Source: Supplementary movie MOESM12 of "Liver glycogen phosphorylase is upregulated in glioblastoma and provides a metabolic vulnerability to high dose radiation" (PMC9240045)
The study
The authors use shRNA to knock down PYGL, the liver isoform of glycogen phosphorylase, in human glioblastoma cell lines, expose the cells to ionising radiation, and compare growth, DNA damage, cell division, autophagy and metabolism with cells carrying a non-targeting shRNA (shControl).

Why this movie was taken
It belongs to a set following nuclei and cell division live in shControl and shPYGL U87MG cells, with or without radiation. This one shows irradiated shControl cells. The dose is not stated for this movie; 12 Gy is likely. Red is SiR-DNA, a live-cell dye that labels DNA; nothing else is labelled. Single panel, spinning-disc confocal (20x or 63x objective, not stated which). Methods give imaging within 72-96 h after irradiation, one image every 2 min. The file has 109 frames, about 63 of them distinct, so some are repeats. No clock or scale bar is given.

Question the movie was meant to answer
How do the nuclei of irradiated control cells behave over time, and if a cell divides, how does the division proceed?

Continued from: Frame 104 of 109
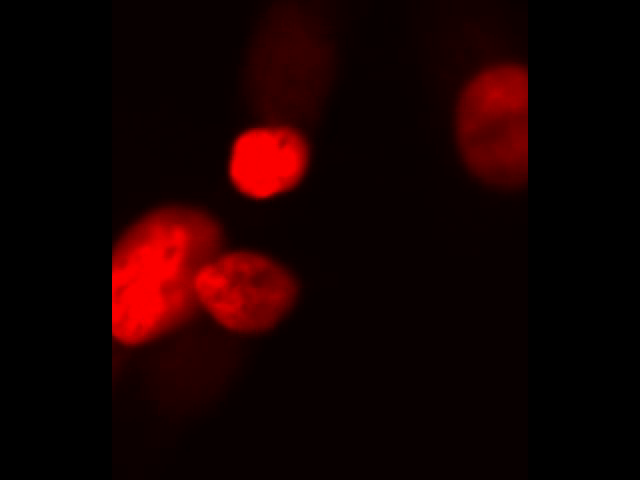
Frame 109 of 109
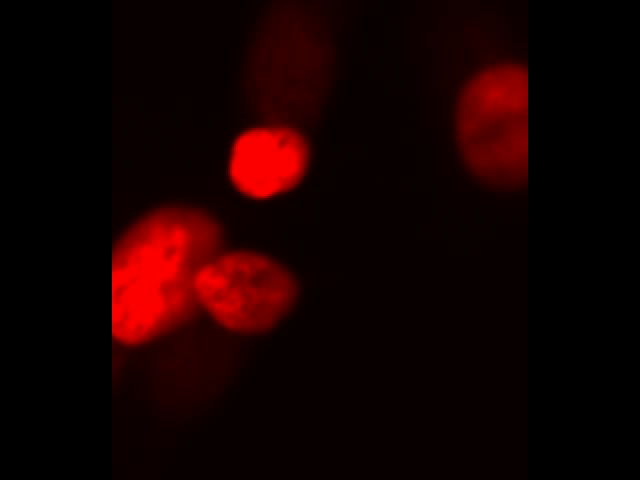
The daughters take no further visible step. The nearer nucleus keeps its mesh and dense end clump, the farther one its cleft, and the interphase neighbour's chromatin matches gap for gap, so the movie almost certainly ends on a repeated time point, not on arrested nuclei.

Over the whole movie, this irradiated control cell completed a two-way chromosome segregation: it aligned its chromosomes, separated them into two sets, pinched its cytoplasm between them and formed two nuclei, with no persistent bridge or separate micronucleus seen in the imaged plane. Its checkpoints therefore let it through mitosis, probably after repair or tolerance of its damage, but small fragments, thin DNA threads and unrepaired breaks could escape SiR-DNA. The nearer daughter reached an interphase-like state. The farther one enlarged by about half after early telophase but stayed dense, so it remains open whether its chromatin lags or is simply thicker and saturated. The once-notched neighbour stayed in interphase, either arrested or just between divisions. One division cannot show how often control cells succeed, or whether PYGL made this possible; that needs the shPYGL movies and counts.

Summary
Radiation breaks DNA; checkpoints delay division, but a cell that re-enters the cycle must still compact, align and separate its chromosomes. The file holds only 19 different images: after frame 1, each is held for six frames. At one image every 2 min they span about 36 min, but no clock is shown and images may have been left out, so order is firmer than duration.

One irradiated control cell started in prophase (frame 1) and by frame 8 was in prometaphase, its envelope probably gone. Its chromosomes formed an open ring (frame 14), then a ragged plate (frame 38) that tightened (frame 44). By frame 50 sister chromosomes had separated into two opposed sets, as expected once APC/C and separase release cohesion; by frame 56 the cytoplasm had pinched between them. The sets compacted in telophase (frames 62-80). The nearer daughter regained mottled, interphase-like chromatin from frame 86. Its sister enlarged by about half (frames 62-98) but stayed denser to the end. The notched neighbour remained in interphase. SiR-DNA shows none of the spindle, envelope or glycogen machinery inferred here.

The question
The movie answers clearly for one cell, partly for irradiated control cells in general. This cell divided in two directions: it aligned its chromosomes (frame 38), separated them into broadly similar sets (frame 50), furrowed (frame 56) and formed two nuclei (frames 86-109). Short arms trailed at anaphase, but no persistent bridge or separate micronucleus appeared in the imaged plane. In the paper's unirradiated shControl movie, one cell takes about as many images from its last intact nucleus to anaphase (eight) and from anaphase to mottled daughters (about six), so no mitotic delay is evident here if image spacing is equal. The companion irradiated shControl movie ends otherwise: its plate persists, then scatters into several unequal masses. Control cells can therefore divide or fail after radiation; two cells give no rate. Small fragments, thin DNA threads and chromosomes outside the section could be missed. Interphase neighbours kept a chromatin mesh without dividing or visibly fragmenting; whether they were arrested is unknown. Abscission, repair and later daughter survival are not shown. Whether PYGL matters needs the shPYGL movies and counts.

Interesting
1. The sisters rebuild their nuclei unequally: the nearer is mottled by frame 92, the farther larger but still dense at frame 109. In the unirradiated control division the two sisters end about equally bright and mottled. This could mean delayed decondensation, unequal DNA content, or only a thicker nucleus with saturated signal. Confidence in a real lag is low to moderate. Unsaturated z-stacks with integrated DNA signal, plus a nuclear-import reporter, would test it.

2. The interphase neighbour is two-lobed or notched (frames 1, 50), then has a smooth outline with a bright and a dim part (from about frame 74). Reversible deformation is possible, but the brightness step may mean part of it tilted out of focus, or two overlapping nuclei. Confidence that lobes persist is moderate; z-stacks with lamin labelling would decide.

3. Trailing arms at anaphase (frame 50) and a point on the farther set toward its sister (frames 68-74) later disappeared. These could be ordinary long arms or briefly entangled, damaged DNA. SiR-DNA under imaging light can itself entangle chromosomes and cause anaphase bridges in other human lines (PMC10509460), so radiation would not be the only suspect. Confidence in damage is low. γH2AX, PICH and centromere staining, compared with unirradiated anaphases and with another DNA marker, would test it.

